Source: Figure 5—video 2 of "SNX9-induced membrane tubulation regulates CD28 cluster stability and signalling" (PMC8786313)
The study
The authors activate Jurkat T cells (human T cell line) on antibody-coated glass or with antigen-presenting cells, and change SNX9 levels by CRISPR knock-out or overexpression to ask what SNX9 does for CD28 at the immunological synapse.

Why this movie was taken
It is a photobleaching (FRAP) experiment on live cells on glass coated with anti-CD3 and anti-CD28. Four cells side by side, labelled left to right: wild type, SNX9KO#3, SNX9KO#4, and wild type also expressing SNX9 (SNX9-mCherry, magenta). All express CD28-EGFP (cyan). The white box on each cell is enlarged in the inset; the dashed outline there marks the region bleached with an 800 nm two-photon laser. The methods give one frame before bleaching, five bleaches of 5 s each, then a frame every 10 s for 384 s. No clock or scale bar is visible in the frames supplied; how the file's frames map to real time is unsure.

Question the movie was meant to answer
What happens to the CD28-EGFP signal in the bleached region over time, and does it depend on the SNX9 level?

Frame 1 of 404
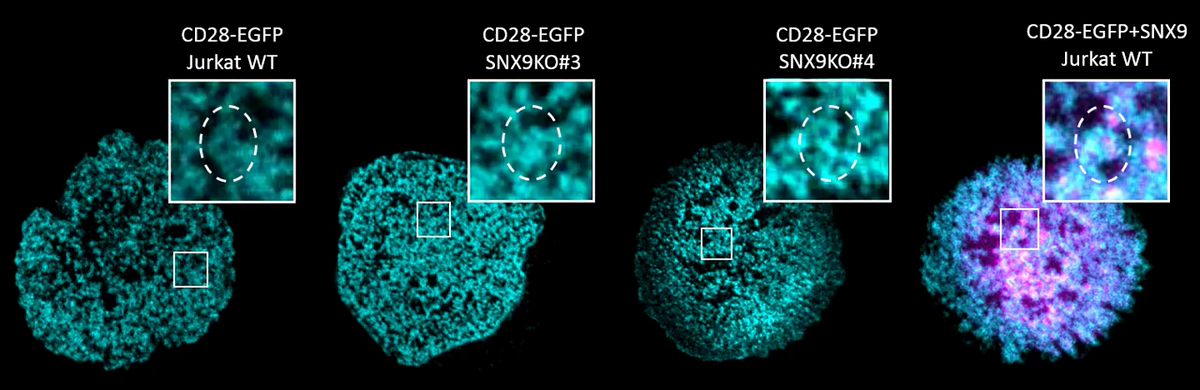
These four Jurkat T cells have spread flat against anti-CD3 and anti-CD28 glass, which stands in for an antigen-presenting cell and engages the T-cell receptor and its co-receptor CD28 together. In known T-cell biology, CD28 adds a second signal through kinases recruited to its tail. SNX9 binds phosphoinositide-rich membrane, bends it through its BAR domain and recruits dynamin and actin-nucleation factors, so it could influence how CD28 is clustered, moved or internalised.

The bleach will permanently darken the EGFP in a small patch. Any return must come from unbleached CD28 entering, by diffusion in the membrane or perhaps by vesicle delivery, while CD28 held by the antibody or in stable clusters should stay dark.

The cells appear to be in the pre-bleach state, since CD28 still fills every outlined region. CD28 forms a fine mesh of patches and gaps across each contact, including in both knockouts, so SNX9 is not needed for CD28 to reach this surface. In the overexpressing cell, SNX9 is strongest centrally and fades toward the ragged margin, where CD28 continues. SNX9 also persists faintly in CD28-poor gaps, probably as a cytosolic pool, so the two proteins overlap only partly.

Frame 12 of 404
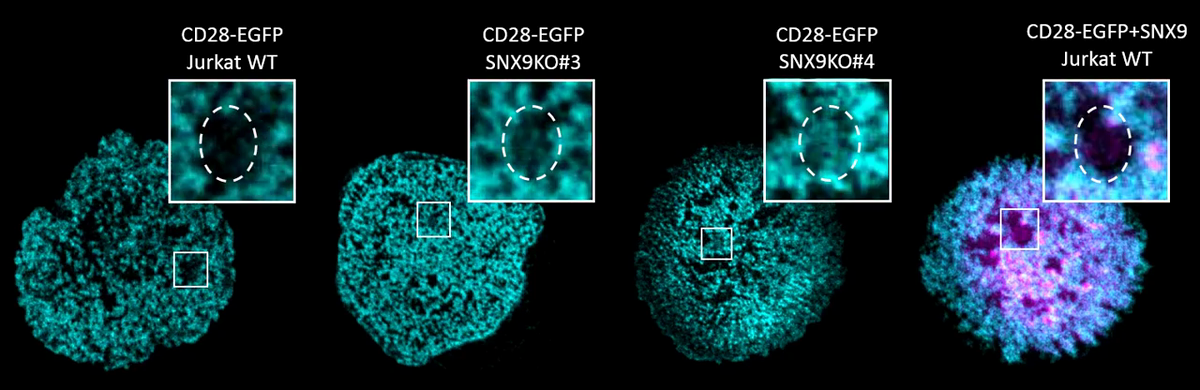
The laser has now destroyed much of the EGFP on CD28 inside the outlined patch of each cell. The receptors themselves are probably still there, so this is a loss of label and not a CD28 response.

The loss is deep in the wild-type and SNX9-overexpressing patches, which keep about a fifth of their CD28 signal, but it is only partial in the knockouts: SNX9KO#3 keeps nearly half and SNX9KO#4 about two-thirds, as a blurred haze. Some unbleached CD28 may already have moved in between pulses, or the bleach may simply have been less efficient there. This frame cannot separate these, so recovery has to be judged from each cell's own starting depth.

In the overexpressing cell, the SNX9 spots inside the outline have mostly faded to a faint, even signal. The laser probably bleached mCherry too, so this need not mean that SNX9 left. The dark patch has a fairly sharp edge and the surrounding CD28 mesh keeps its pattern, which suggests that much of the receptor moves slowly on this timescale. Recovery is not yet evident.

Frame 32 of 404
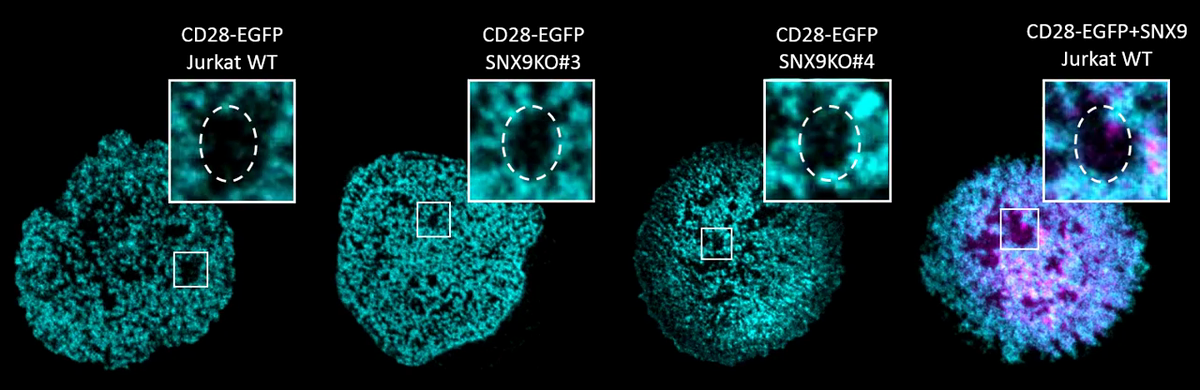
The laser is most likely still bleaching CD28-EGFP, so the cells are not yet in recovery. Both knockouts lose most of their remaining CD28 haze in two discrete steps, and the wild-type patch darkens a little further. The haze was therefore probably EGFP that the first pulses had missed, and it gives no evidence of fast CD28 entry when SNX9 is absent.

The cores of all four patches are now similarly dark, about a tenth or less of their starting signal, although the knockouts still keep more CD28 along the rim. Little labelled CD28 refills the interior between pulses, as expected if antibody on the glass holds much of it. The receptor is not frozen, though: in SNX9KO#4 the surrounding CD28 patches change shape, and some brighten just beside the outline and at its lower edge.

In the overexpressing cell, an SNX9 spot stands out inside the upper rim with little CD28 signal. SNX9 was already concentrated at this site before the bleach and lost only part of its signal there, so surviving mCherry explains most of it, perhaps with some fresh binding. Because the CD28-EGFP beneath it was destroyed, this does not show the proteins separating.

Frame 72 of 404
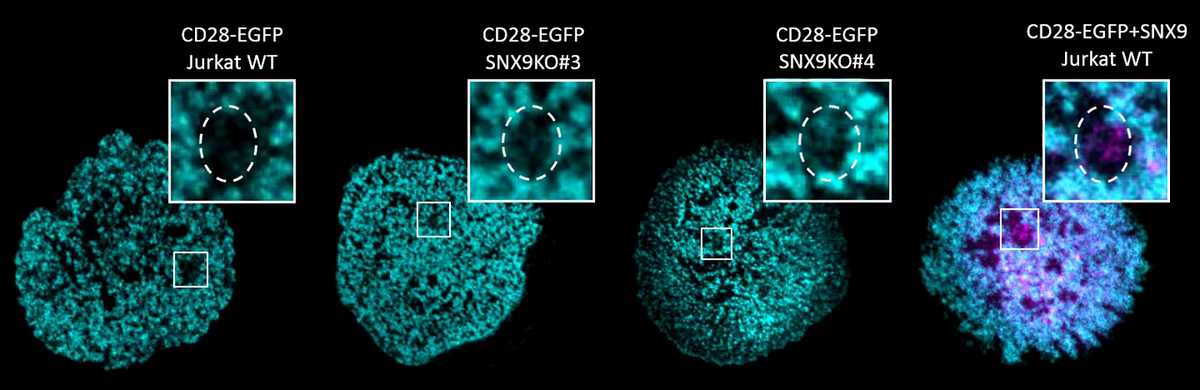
SNX9 is coming back into the bleached patch of the overexpressing cell far faster than CD28. A diffuse SNX9 signal fills the outline about a quarter of the way into the interval, and within about two recorded images (roughly 20 s) the patch regains the SNX9 level, relative to the rest of the cell, that it had before the bleach; it then breaks into several spots. This favours new SNX9 binding over surviving mCherry. SNX9 probably exchanges between cytosol and membrane, whereas CD28 must move through the membrane and can be held by antibody. The patch is about twice as rich in SNX9 as the CD28-poor gaps, but so it was before the bleach, so no special response to the laser is needed. SNX9 has probably rebound to membrane that still contains bleached, invisible CD28.

Bleaching of CD28 bottoms out early in the interval and recovery is only beginning. SNX9KO#4 has regained about a quarter of what it lost, SNX9KO#3 and wild type little more than a tenth, and the overexpressing cell about a twentieth. Around the SNX9KO#4 patch CD28 clusters keep rearranging, so some of its gain may be neighbouring clusters edging inward. An SNX9-dependent difference in CD28 mobility is not established.

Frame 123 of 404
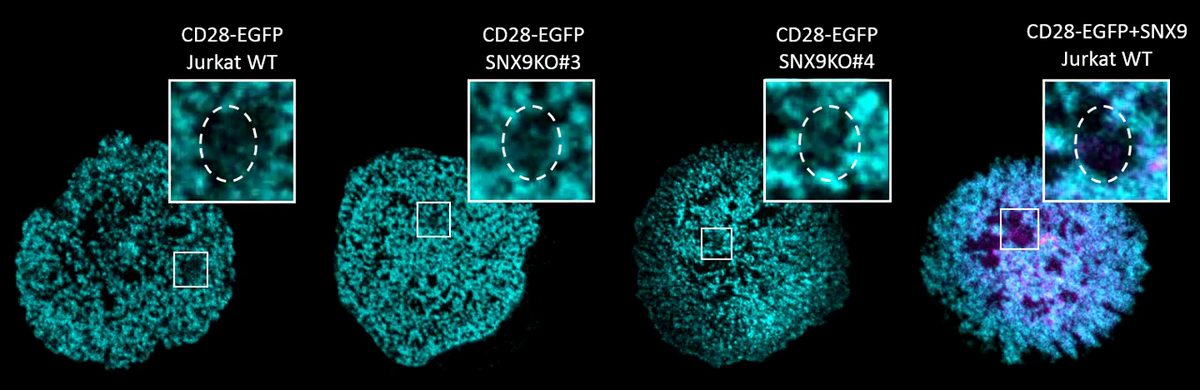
SNX9 is losing signal throughout the overexpressing cell, and the bleached patch fades with it. The SNX9 spots inside the outline give way to a faint, mottled signal, but unbleached membrane has also dropped, leaving the cell with little more than half its starting SNX9 signal. The loss is similar in bright, dim and CD28-poor regions, which points mainly to mCherry bleaching during imaging, with release from the membrane also possible. The patch declines somewhat faster than matched membrane, so a modest part of the rapid rebound was transient; its level never exceeded its original share, so exchange with cytosolic SNX9 still explains most of it. A bright SNX9 spot beside the patch persists.

CD28 returns in three of the cells. By the end of the interval the wild-type patch has regained more than a third of what it lost, level with SNX9KO#4, and SNX9KO#3 about a quarter, although SNX9KO#3 brightens across its whole contact in the last image, as a focus change would. The wild-type patch still looks faint because it held less CD28 to begin with. The early lead of SNX9KO#4 has therefore gone. The overexpressing patch has regained less than a tenth, with CD28 mainly along its rim.

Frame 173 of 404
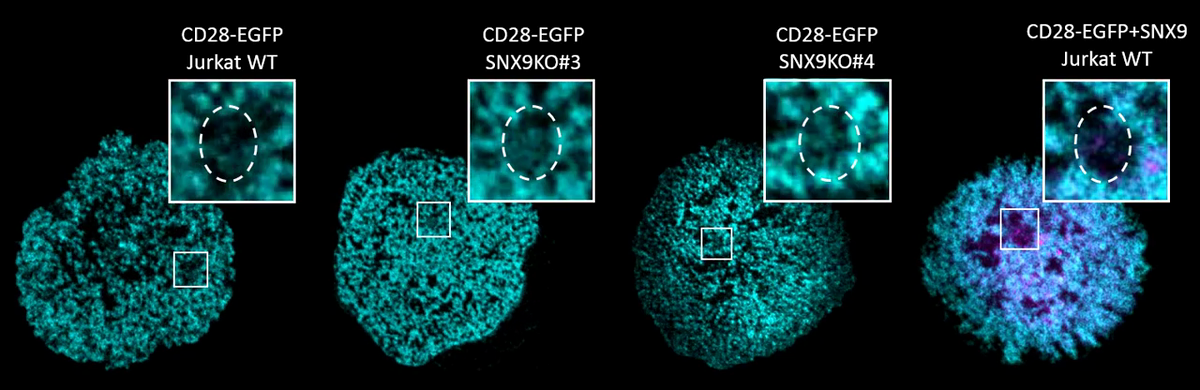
Labelled CD28 keeps seeping into the bleached patches, and having SNX9 at its normal level does not hold it back. The wild-type patch holds at a little over a third of its lost signal, SNX9KO#4 fluctuates between about a third and a half, and SNX9KO#3 climbs to about a third. The wild-type patch still looks dark because it started with less CD28, so on its own scale it does as well as the knockouts. The exception is the overexpressing cell, where only about a tenth has returned and the core is nearly empty of CD28.

The refill is dim and lacks the bright clusters outside, so a mobile part of the CD28 is probably diffusing in while antibody-held receptor stays put. Freely diffusing membrane proteins usually cross a micrometre-scale patch within tens of seconds, so this exchange is hindered in every cell. Excess SNX9 might add to the restraint by stabilising clusters. A shortage of labelled CD28 nearby is a poor explanation, since much of the membrane around that patch remains CD28-rich, with gaps mainly along one side.

In the overexpressing cell, small SNX9 spots reappear inside the patch only at the end, too briefly to call a second recruitment.

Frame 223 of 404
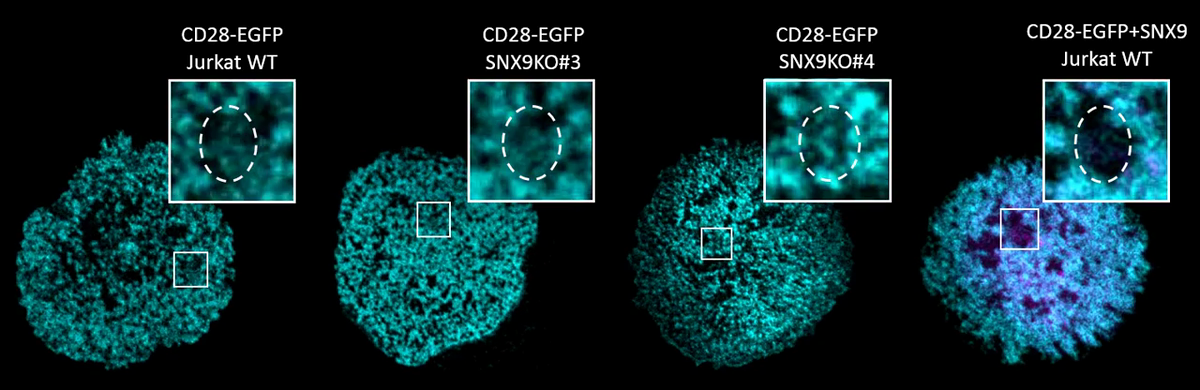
CD28 is still entering, and the wild-type cell makes the largest gain. Its dark core gives way to a thin, even haze that by the end amounts to about 60% of the signal lost, ahead of SNX9KO#4 at nearly half and SNX9KO#3 at about a third, whose patch only flickers and dims briefly with its whole contact. Normal SNX9 therefore does not keep CD28 out in this cell. In SNX9KO#4 the interior becomes more textured as small CD28 patches appear within it and neighbouring clusters change shape, so rearrangement of the network probably contributes alongside diffusion. Each patch stays dimmer than the mesh around it, as expected if antibody holds part of the receptor.

The SNX9-overexpressing patch still has almost no labelled CD28 in its interior and gains nothing further. Its late SNX9 spots fade early without building up, so they were not a second recruitment. The strong SNX9 spot beside the patch, long-lived until now, weakens by about a third, more than the cell as a whole, consistent with some SNX9 leaving that site. Much of the membrane around this patch is rich in CD28, so the poor refill points to restrained receptor and not to a lack of supply.

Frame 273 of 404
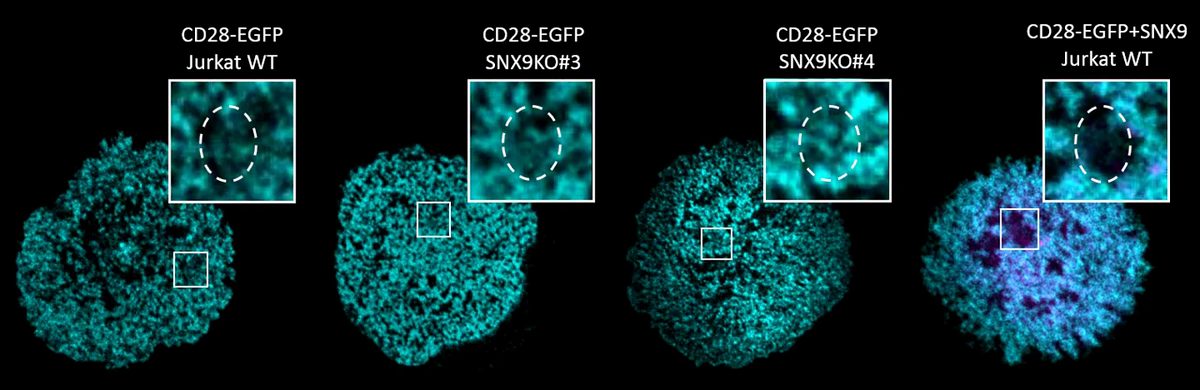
CD28 exchange reaches its plateau in the wild-type cell, while SNX9KO#4 is still gaining. Small CD28 patches inside the SNX9KO#4 outline appear, blur and re-form, but the patch as a whole rises from nearly half to about 60% of its lost signal and so catches up with wild type. Bright clusters at the lower rim and upper right outside persist. Its footprint on the glass is now about 8% larger than before the bleach, unlike the other cells, so continued spreading may be helping to move its membrane and CD28 network.

The SNX9KO#3 patch levels off at little more than a third. One knockout thus matches wild type and the other falls below it, so loss of SNX9 does not speed or increase CD28 recovery in these single cells.

The overexpressing cell still has only about a tenth of its CD28 signal back. SNX9 in the patch is faint, with no new surge, so the poor refill outlasts the early SNX9 rebound. The SNX9 spot beside the patch, which had weakened, regains brightness at nearly the same site while SNX9 elsewhere keeps fading. Bleaching cannot cause such a return, so this is probably a lasting site where SNX9 binds and leaves, though small focus changes could contribute.

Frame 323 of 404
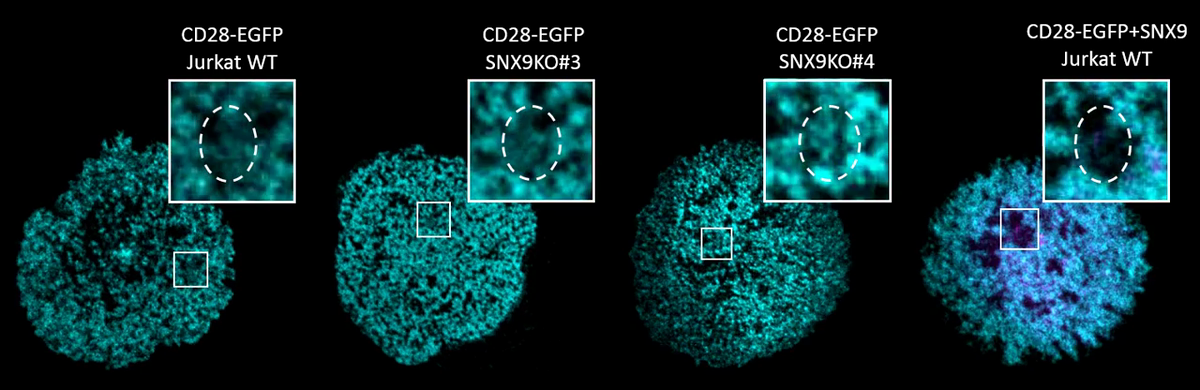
CD28 exchange is now at a plateau in every cell. The wild-type and SNX9KO#4 patches both hold about 60% of the signal they lost, SNX9KO#3 a little over a third and the overexpressing cell about a tenth. SNX9KO#4 looks fullest only because its CD28 signal was strongest before the bleach. The small CD28 patches inside its outline continue to change shape without a net gain, so labelled receptor there is being rearranged, while the mesh outside keeps its broad pattern, as expected if antibody holds much of the CD28.

In the overexpressing cell, CD28 still barely enters the patch. SNX9 forms faint spots inside it about midway and again at the end, each brief and weak. Just beside the patch, the SNX9 spot persists with modest fluctuations, and at the end its brightest point lies slightly to one side of where it was. It has kept its signal better than the cell as a whole, which supports a lasting SNX9-rich site with turnover within it. CD28 refill in the patch does not follow these fluctuations.

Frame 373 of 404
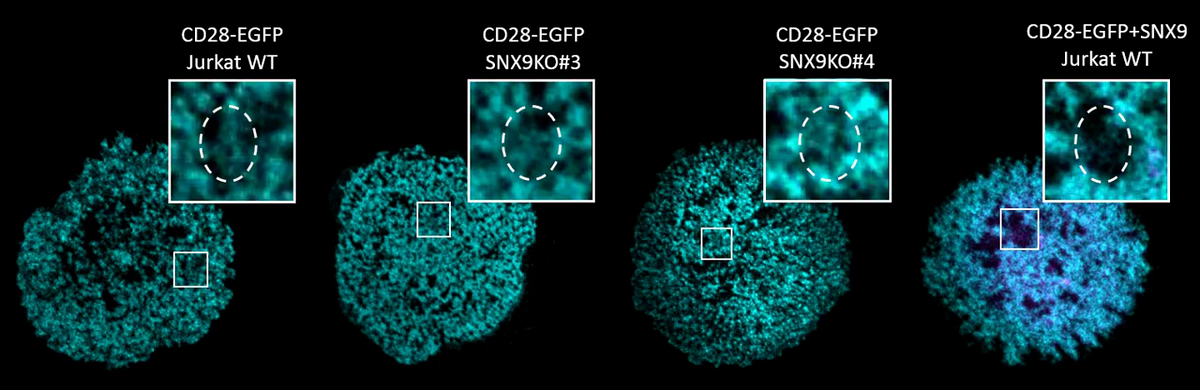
CD28 exchange stays at its plateau, and the cells show no new phase of recovery. In SNX9KO#4 the mesh beside the patch keeps changing: the bright cluster at its lower right loosens and dims while the one at upper right persists, and the interior haze shifts in texture around the same level. Contrast with the neighbourhood can therefore change without labelled receptor entering or leaving.

The wild-type patch now holds faint CD28 texture and keeps about 60% of its lost signal, as SNX9KO#4 does, while SNX9KO#3 stays at little more than a third. That the two knockouts straddle no common value, and neither exceeds wild type, argues against a simple effect of SNX9 loss.

In the overexpressing cell, CD28 haze remains confined mainly to the patch margin and the core stays nearly empty. SNX9 inside remains faint, and the neighbouring SNX9 spot keeps fluctuating near the same site. CD28-rich membrane still borders much of this patch, so restraint by excess SNX9 is a more likely explanation than a sparse supply, although one cell cannot exclude a local difference in attachment or in the effect of the laser.

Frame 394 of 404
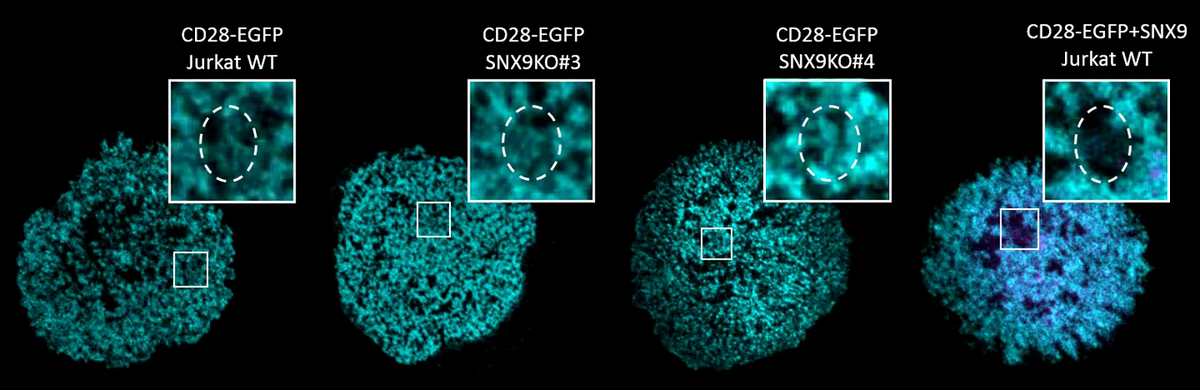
CD28 exchange remains at its plateau as the recording nears its end. The wild-type and SNX9KO#4 patches have regained around 65% of the signal they lost and SNX9KO#3 about 40%, so a sizeable antibody-held fraction probably remains unreplaced in each. In SNX9KO#3, CD28 brightens by about 12% across the whole contact in one early step while its mesh keeps its pattern. A shift in focus or membrane-glass distance explains this better than new receptor arriving, and the patch stays dimmer than its surroundings. In SNX9KO#4, small CD28 patches inside the outline sharpen and rearrange, continuing the local remodelling. The wild-type patch keeps its faint texture.

In the overexpressing cell, weak SNX9 spots appear in the CD28-poor core and fade again, so SNX9 still visits this membrane briefly without CD28 refilling it; only about a tenth of the CD28 signal has returned. Across these single cells, CD28 recovers least by far with excess SNX9, while wild type matches one knockout and exceeds the other. That hints that extra SNX9 can restrain CD28, but not that the normal amount does.

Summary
CD28 in the T-cell membrane binds antibody on the glass and forms a mesh across the contact. The two-photon pulses destroyed EGFP in one patch per cell, so later signal had to come from labelled CD28 entering. Each of 40 recorded images is held for about ten file frames, matching the ten-second interval in the methods, so one frame is about one second. Bleaching deepened until about frames 32 to 42. CD28 then returned over minutes: by frame 123 about a third of the lost signal was back in wild type and SNX9KO#4, and both levelled off near 60%, wild type by about frame 223 and SNX9KO#4 by about frame 263. SNX9KO#3 levelled off at a little over a third, and the SNX9-overexpressing cell at about a tenth. This fits mobile CD28 mixing slowly past an antibody-held fraction that is much larger with excess SNX9. SNX9 itself returned to the patch within about 20 s, by frame 52. Its signal then fell by about three-quarters over the whole cell by the end, probably mainly through mCherry bleaching.

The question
The movie answers this partly. CD28-EGFP is lost (frames 1 to 42) and returns slowly and incompletely (frames 72 to 394). Recovery was far poorest with excess SNX9, although much of the membrane around that patch was CD28-rich, which suggests that extra SNX9 limits CD28 exchange. Loss of SNX9 did not increase recovery: SNX9KO#4 matched wild type and SNX9KO#3 fell below it. SNX9KO#4 looks fullest, and wild type dim, mainly because their patches differed before the bleach. Allowing for the slow dimming of each whole cell raises wild type to about 75% and SNX9KO#3 to about 45% and leaves the overexpressing cell near 15%. These values assume that display brightness is proportional to signal. One cell per condition, unequal bleach depth and focus changes limit the comparison, and in a companion movie photoactivated CD28 still spreads across a cell expressing SNX9-EGFP, so SNX9 does not simply freeze it. Curves from many cells, plotted against SNX9 level, are needed.

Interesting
First, SNX9 returned to the patch within tens of seconds while CD28 there stayed dark (frames 42 to 72). It regained its pre-bleach share relative to other membrane, then settled somewhat lower. Rapid exchange with cytosolic SNX9 on membrane that still holds bleached CD28 is the simplest reading, with fairly high confidence; a small extra transient after the laser is possible. Bleaching SNX9 alone at low power, with a BAR-domain mutant, would test it.

Second, SNX9 fluctuated at nearly one site beside the patch, weakening around frame 203 and brightening again by frame 263 while the rest of the cell dimmed. This may be a lasting docking site, with moderate to low confidence because focus could contribute. It lasts far longer than single endocytic events, at which SNX9 peaks about 12 s after scission in fibroblasts (PMC3062526). TIRF imaging with clathrin, dynamin and a CD28 uptake assay could test it.

Third, in SNX9KO#4 the CD28 patches look partly aligned in radial rows from the start and rearrange locally, and this cell's footprint grows by about 8%. Actin flow during spreading or membrane folds may organise them. Confidence is low, since SNX9KO#3 shows this less. Actin co-imaging, actin inhibitors and SNX9 rescue across many cells would test it.

